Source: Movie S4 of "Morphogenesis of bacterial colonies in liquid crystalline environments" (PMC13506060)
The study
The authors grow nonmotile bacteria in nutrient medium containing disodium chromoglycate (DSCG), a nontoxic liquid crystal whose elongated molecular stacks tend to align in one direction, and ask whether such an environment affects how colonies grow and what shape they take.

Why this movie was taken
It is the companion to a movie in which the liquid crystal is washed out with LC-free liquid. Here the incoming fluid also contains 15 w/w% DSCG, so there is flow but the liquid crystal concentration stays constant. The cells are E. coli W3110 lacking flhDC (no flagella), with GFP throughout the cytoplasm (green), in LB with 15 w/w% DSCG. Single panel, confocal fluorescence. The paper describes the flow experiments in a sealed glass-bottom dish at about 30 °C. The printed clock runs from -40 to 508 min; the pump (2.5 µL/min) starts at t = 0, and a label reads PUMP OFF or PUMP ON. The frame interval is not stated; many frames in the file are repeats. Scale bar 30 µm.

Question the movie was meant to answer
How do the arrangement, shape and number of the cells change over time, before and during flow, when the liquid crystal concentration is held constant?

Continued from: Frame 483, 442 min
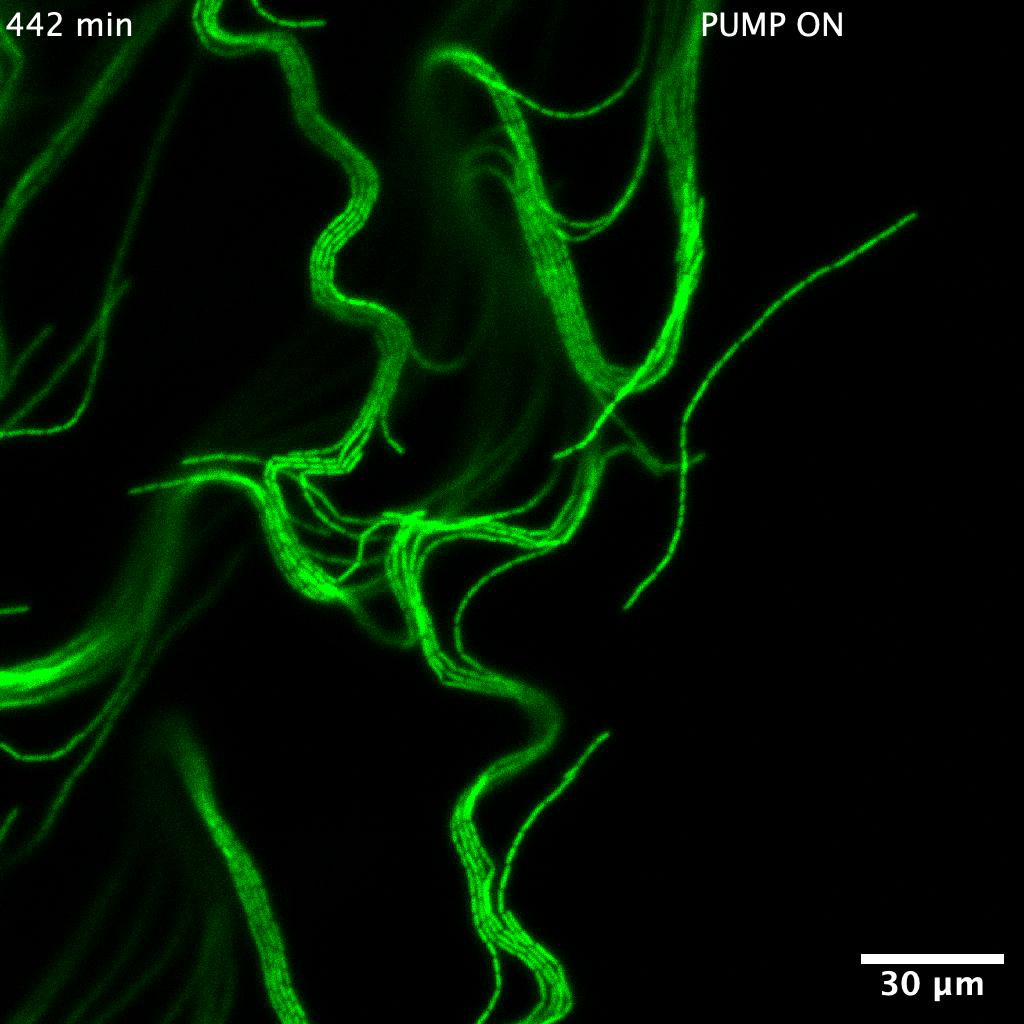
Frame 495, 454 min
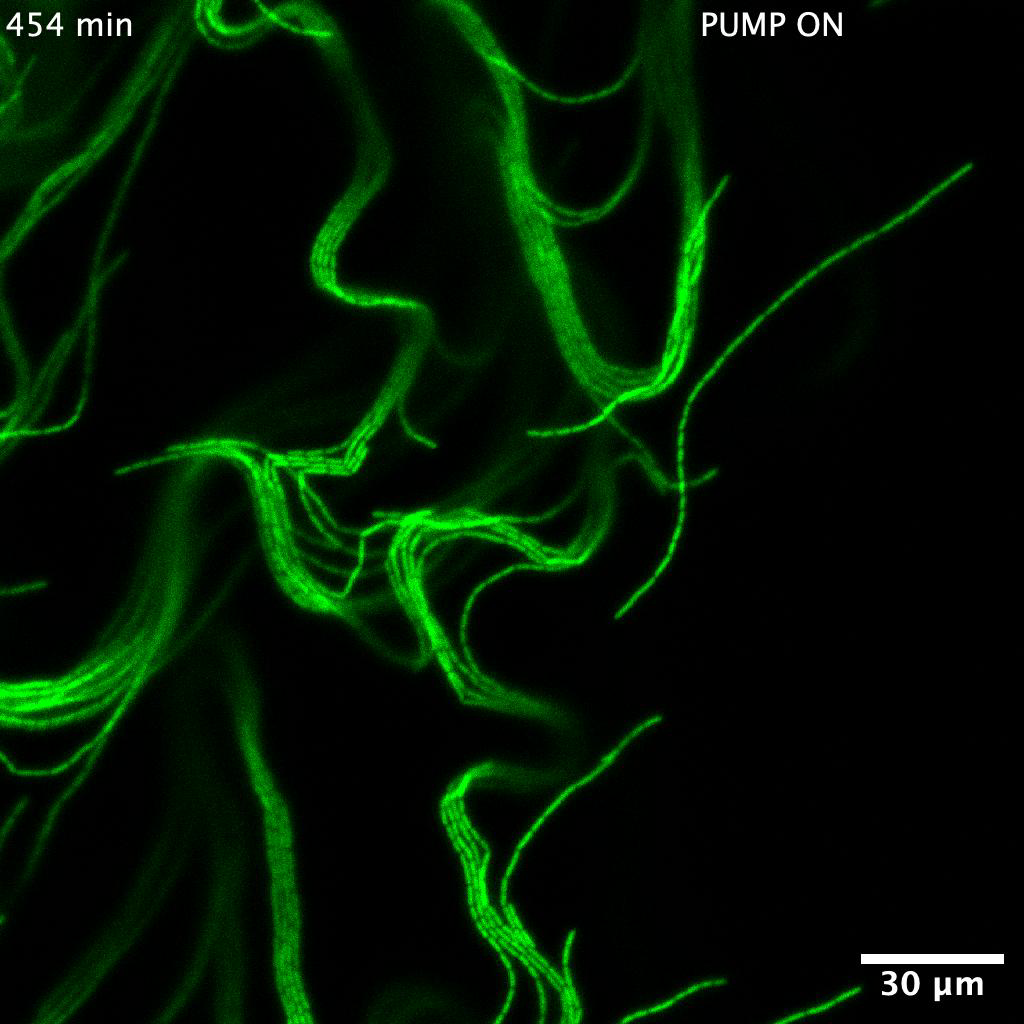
The cells' growth keeps pushing buckled bundles out of plane. In the S below the trough, the outer bend bulges further and fades between about 450 and 454 min, leaving only a faint glow joining its limbs, so it has probably left focus rather than broken. The wavy bundle's upper stretch blurs too, and its peeled file swings about 7 µm away. Vertical buckling gives excess length somewhere to go, probably against less crowding than sideways.

The severed chain grows from about 109 to 127 µm (1.17-fold, against 1.16 predicted by a 55-min doubling). From 446 to 454 min, blurred strands outside the focal plane sweep past it within minutes, probably carried by flow, yet it keeps its smooth curve. Flow therefore moves other chains without visibly disturbing this one or slowing its growth.

Contacts still exchange: two strands beside the trough zip together by about 452 min, while a free end splays from the U's far limb from about 448 min. Rods remain short and chained.

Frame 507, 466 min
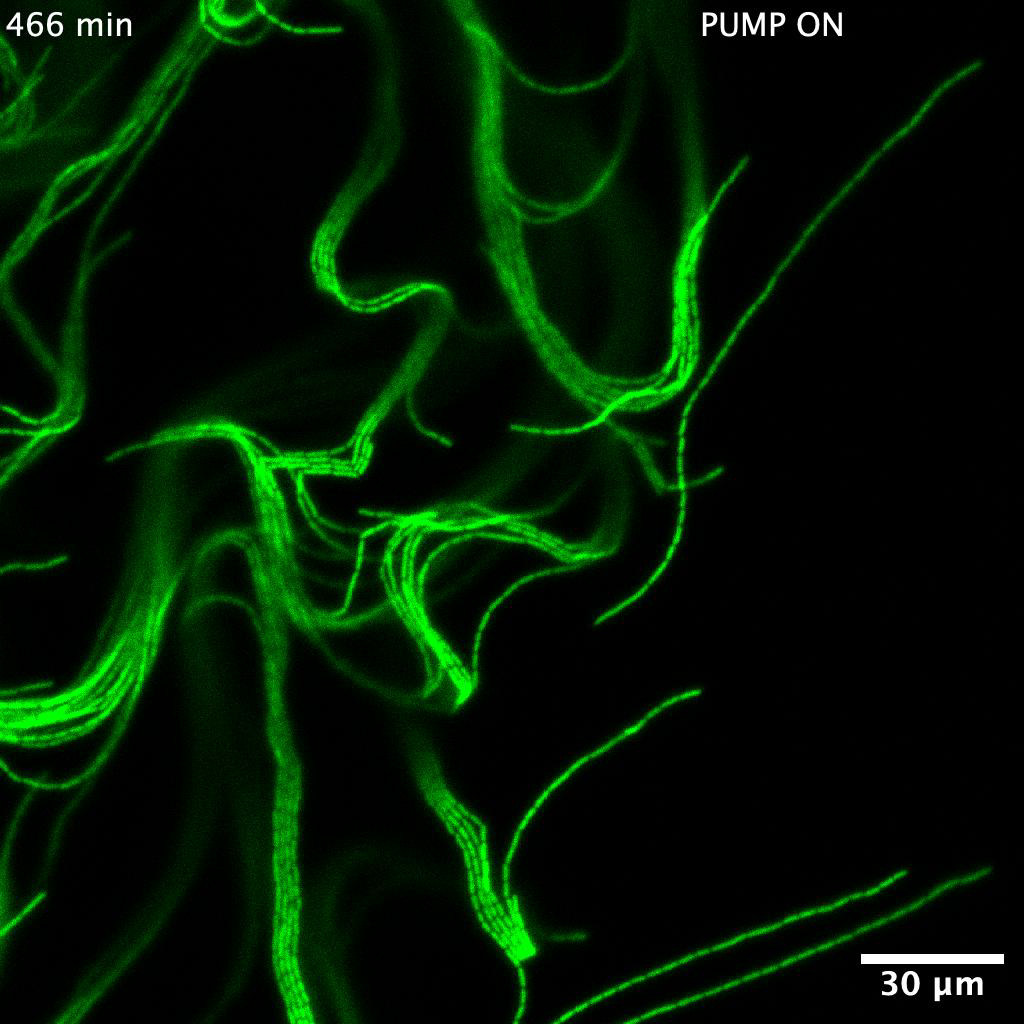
The cells' growth now stands buckled bundles on end rather than spreading them sideways. The S's outer bend draws back between 456 and 460 min, leaving each limb apparently cut short. At 466 min, several files stop together in a bright, blunt tip, with faint glow leading away from it, and a similar blunt fold appears farther down. Files turning vertically through the focal plane probably explain both, although a break at the faded bend cannot be excluded.

The severed chain grows from about 127 to 147 µm (1.16-fold, exactly as a 55-min doubling predicts) and straightens further, so neither flow nor crowding has slowed growth. Two single chains in open medium advance about 37 and 44 µm while staying nearly parallel, consistent with liquid crystal alignment. That advance would need more than 220 µm of growing chain behind each, unless sliding contributes.

Deep beside the trough, an arched bundle comes into focus and meets the neighbouring limb. Rods remain short and chained.

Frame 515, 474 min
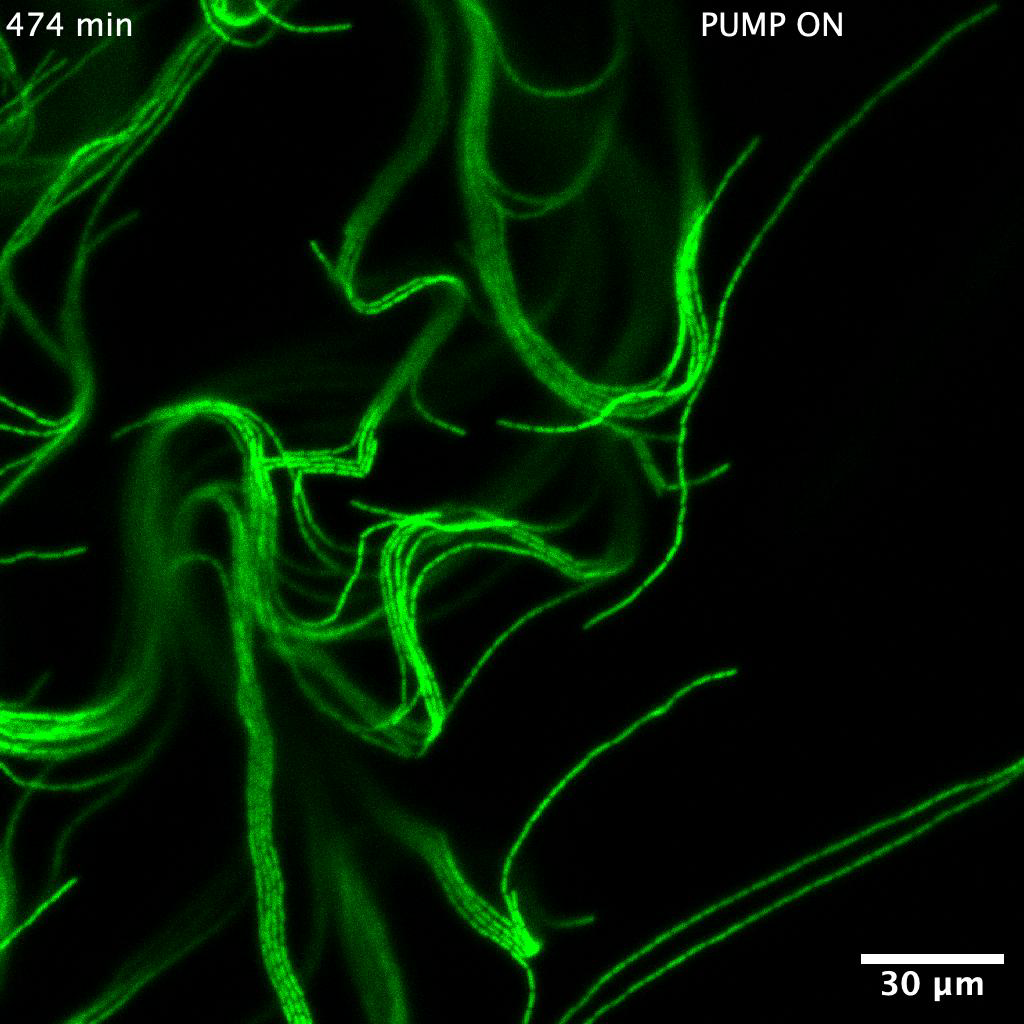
The cells' growth keeps folding bundles through the focal plane, and one doubt is now settled: at the upper blunt tip, files come into focus and loop back toward the trough, so this is a sharp fold rather than a break. The lower tip stays unresolved. Beside the trough, an arched bundle rises about 10 µm while the neighbouring bundle blurs, consistent with further vertical buckling.

The zigzag bundle yields abruptly. Between 471 and 473 min its outer bend shifts inward and leaves a single chain's free end projecting, probably a file that snapped or slipped out as stored bending was released.

The severed chain grows from about 147 to 163 µm (1.11-fold, as a 55-min doubling predicts). Files of the U's far limb splay outward and come to lie against it, and the two open-medium chains converge, which attraction or flow could explain. Resolved rods remain short and chained, so flow at constant DSCG still has not slowed growth.

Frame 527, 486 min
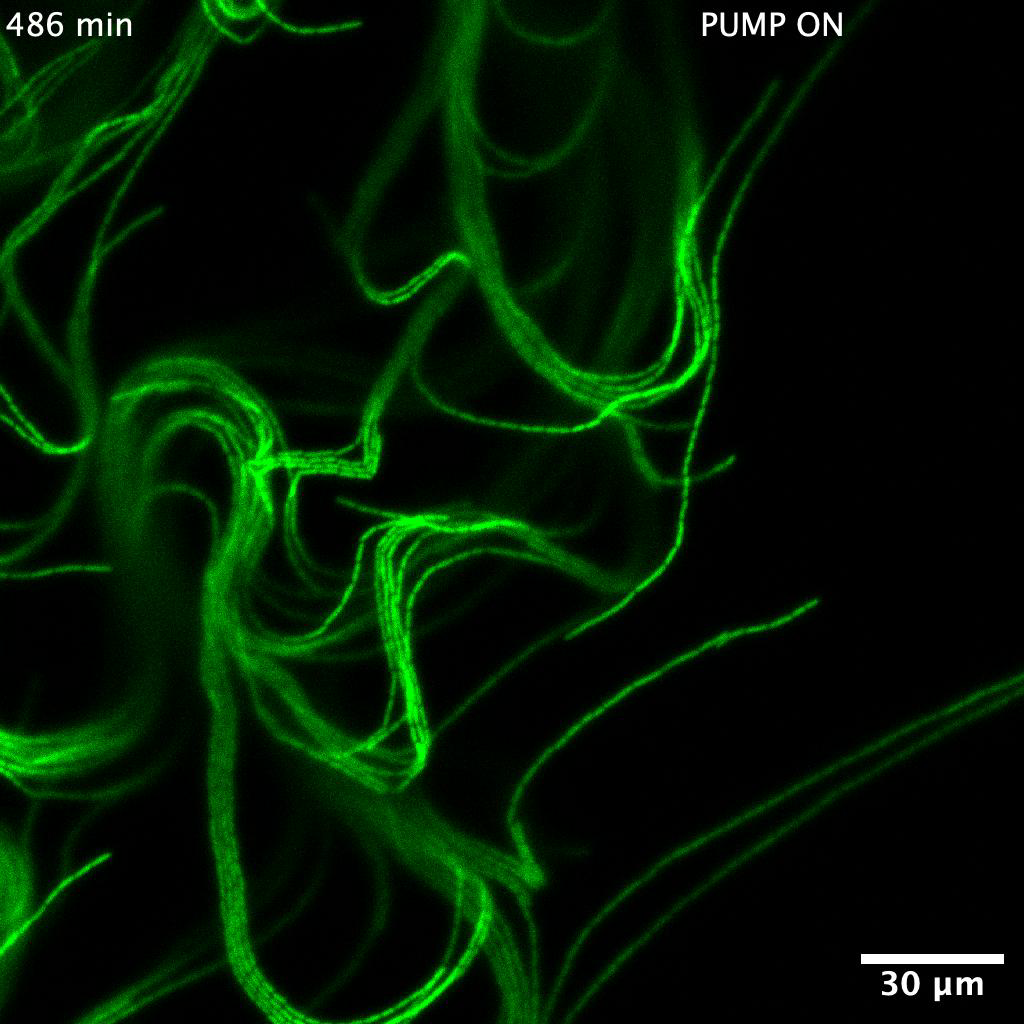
The cells' growth now drives the long bundle below the arch from a near-straight column into a wide U. The column shifts about 10 µm away from its neighbour, its base curves into view by about 480–482 min, and the far limb sweeps across and merges with the bundle at the lower blunt tip, which is lifted about 14 µm. The arch's crest rises about 9 µm and its inner files about 16 µm, pinching a waist below and splaying files where the zigzag bundle attaches. Excess length in constrained bundles fits this, though flow may help carry the limb.

Two free ends near the base of the U, about 8 µm apart at 474 min, grow into apparent end-to-end contact by about 484 min. The liquid crystal probably favours that alignment, but a short overlap is possible.

The severed chain's tip has left view, ending that growth test. The single chain leaving the blunt tip lengthens from about 83 to 95 µm (1.15-fold), still near a 55-min doubling. The open-medium pair drifts sideways by about 17 µm together. Resolved rods remain short and chained.

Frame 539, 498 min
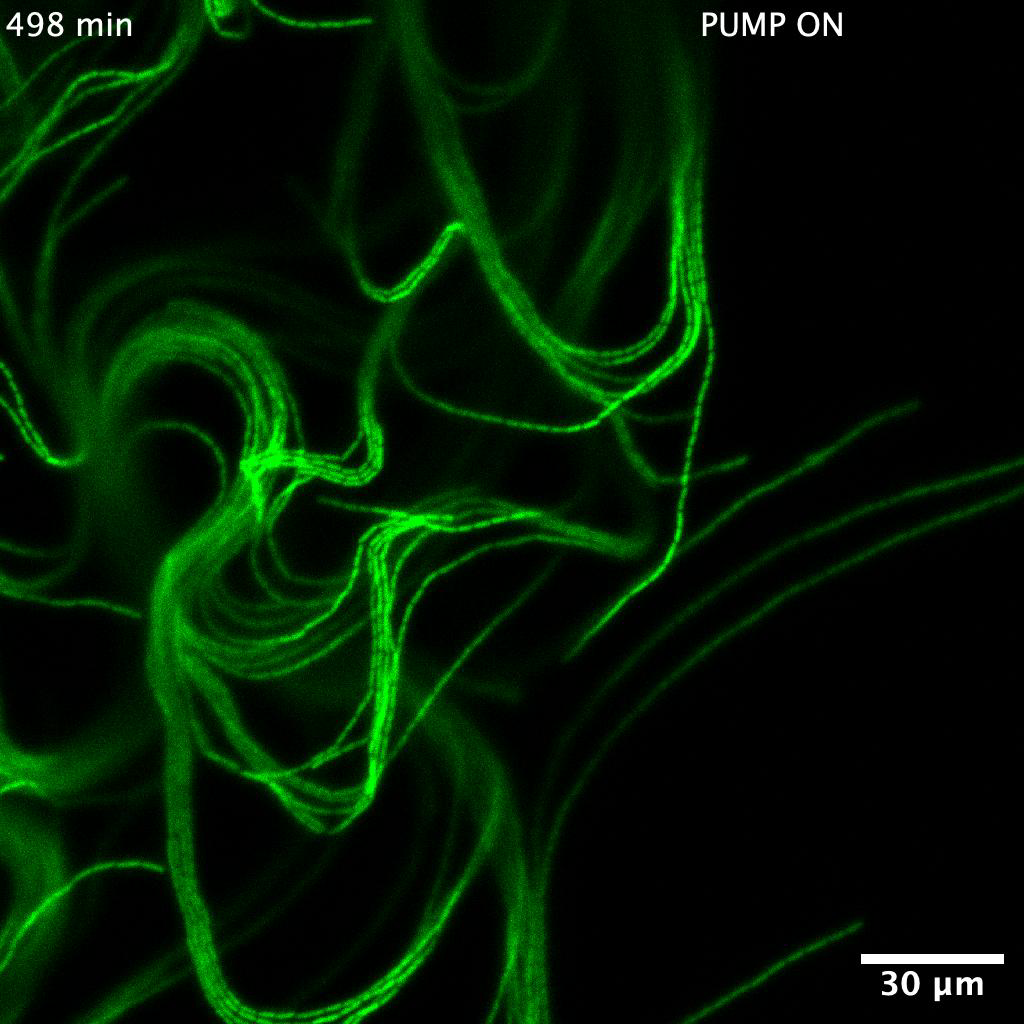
The cells' growth keeps widening the long bundle's U: its near limb bows outward about 10 µm, the arch above rises about 12 µm, and files between them spread into a fan. The S's lower loop sinks steadily; its distance from the upper kink grows from about 56 to 66 µm (1.18-fold, against 1.16 predicted by a 55-min doubling), so elongation can supply the excess length, though fold shape also affects this distance.

The lower blunt tip rises nearly 40 µm and fades, carrying its single chain upward, while the underlying bundle rounds into a blurred arch. The open-medium pair sweeps about 35 µm the same way, still roughly parallel. Such shared movement points to flow or liquid crystal displacement as well as growth.

Outside the U's far limb, the severed chain's upper stretch and the splayed file beside it swing inward together by about 30 µm, and by about 495 min both lie along the limb as extra files. The closing runs along the limb from where they already touched, like the earlier zipping, although the swing is fast enough that flow probably helped. The zigzag's sharp corner rounds without visibly breaking, and the joined ends near the U's base remain continuous. Resolved rods remain short and chained under flow.

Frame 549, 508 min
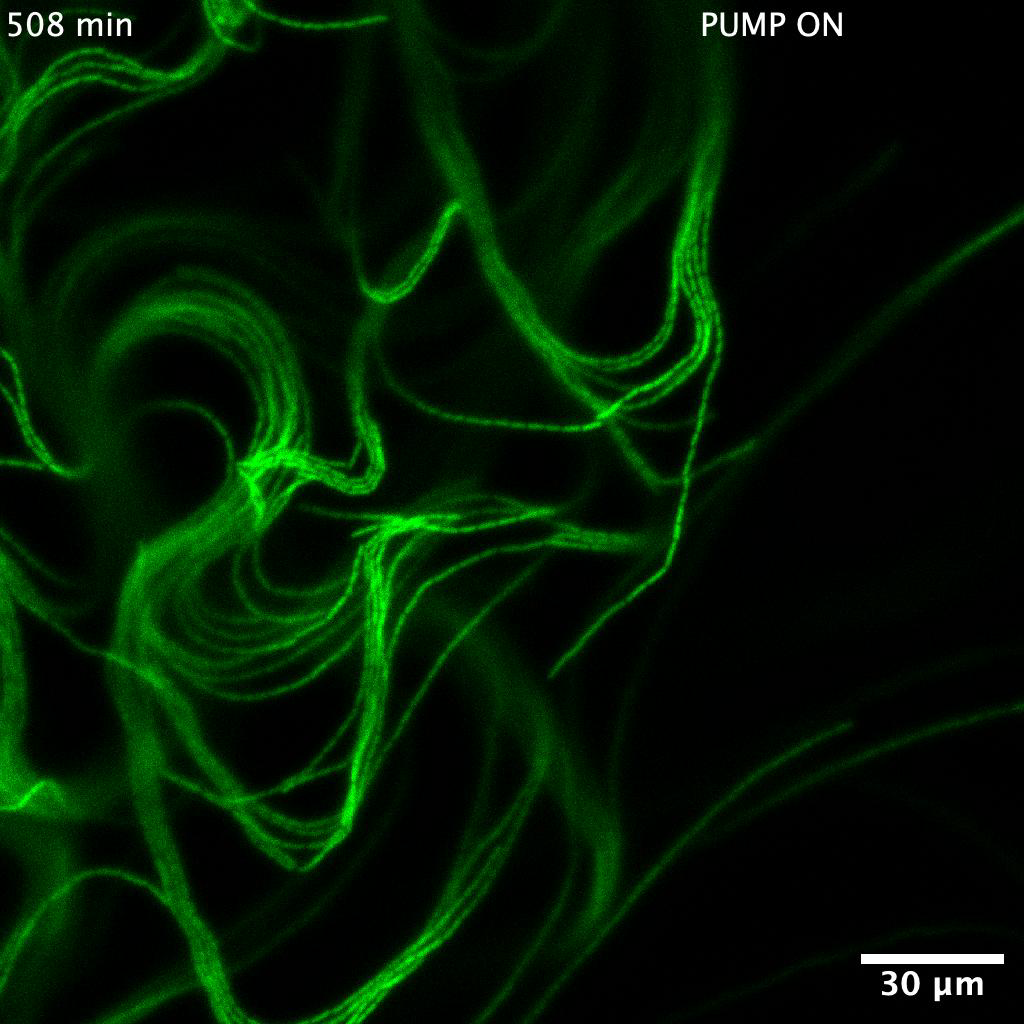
The cells are probably still elongating on schedule after more than eight hours of flow. The severed chain's free lower end, measured from its kink below the U's far limb, grows from about 28–29 to 33 µm. That is near the 1.13-fold predicted by a 55-min doubling, within the uncertainty of placing a kink that sharpens over this time. The S's lower loop also lengthens from about 66 to 75 µm, so elongation can again supply its excess length. The long bundle's near limb bows outward by roughly 7 µm, its blurred neighbour bulges about 15 µm into open medium, and two chain ends close onto the near limb.

The open-medium pair draws together, then sweeps tens of micrometres sideways, fastest after about 503 min. Nearby chains move about 40 µm the same way. Flow or liquid crystal displacement probably carries them, since growth alone would hardly accelerate so suddenly.

Resolved rods are short and end to end to the last frame. Flow at constant DSCG thus coincides with rearrangement, breakage and bundling, but not loss of chaining, as expected if the liquid crystal itself maintains it.

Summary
Nonmotile E. coli elongate and divide at mid-cell, and in DSCG the daughters stay end to end, so growth lengthens chains. Liquid crystal elasticity probably holds the cells in line. At -40 min one chain held about eight rods (37 µm). By 34 min, with flow on, the lineage reached nearly 100 µm and about twenty cells, doubling every 50–57 min on both sides of t = 0. From 12–15 min, breaks and sliding at junctions multiplied the chains; from about 190 min, growth between constrained points bent long chains into folds, several of which later broke. From about 300 min, neighbouring chains gathered into parallel bundles, zipping together and sometimes separating again. From 346 to 508 min, whole bundles buckled, split unevenly and folded out of the focal plane, while some chains were swept sideways, probably by flow. A nearly unloaded severed chain still grew from 57 to 163 µm between 396 and 474 min.  Resolved rods stayed short and chained to the end.

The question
At constant DSCG, cells multiply while keeping their end-to-end arrangement and short rod shape; flow does not disperse them. Single file at -40 min becomes looped chains and small bundles by 314 min, four- or five-file bundles by 396 min, and a folded network at 454–508 min. The movie answers clearly for arrangement, and for shape wherever rods are resolved. It answers only partly for number: early growth is measurable, but later chains leave the field or focus, and others drift in. By itself it cannot separate flow from growth as the cause of each bend or break. The companion movies help. In Movie S2, with DSCG and no pump labelled, chains also fold, break and bundle, so those changes do not need flow. In the washout movie (S3), chains turn jagged after about 190 min of LC-free flow and scatter into short pieces by about 350 min; in Movie S1, without DSCG, cells form a loose cluster instead of chains. Together these support the liquid crystal, rather than still fluid, as what keeps the chains.

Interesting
1. Chains zip progressively and follow a neighbour's curve (338–346 min), yet contacts can reopen. This suggests weak, reversible attraction; I am moderately sure, because growth also presses chains together. Optical tweezers could measure the force between killed chains, comparing DSCG with a non-liquid-crystalline depletant.

2. Several breaks come at sharp bends: after a sideways step in one limb of a fold (249–250 min), at the kink of a chain whose other end was already free (392–393 min), and at a hairpin's apex (418–420 min). Junctions may therefore fail by bending as much as by pulling. I am fairly sure of the events, but unsure of the cause without known forces. Bending and stretching chains with a micromanipulator would test it. Membrane staining and photobleaching of one cell's GFP would show whether its neighbours are fully divided.

3. A bundle develops several short undulations rather than one bow (413–442 min), suggesting that its surroundings resist sideways motion. I am moderately sure of buckling, less of whether elasticity or drag sets the spacing. Measuring wavelength against DSCG concentration, viscosity and file number, with polarised imaging of liquid crystal alignment, could distinguish them.

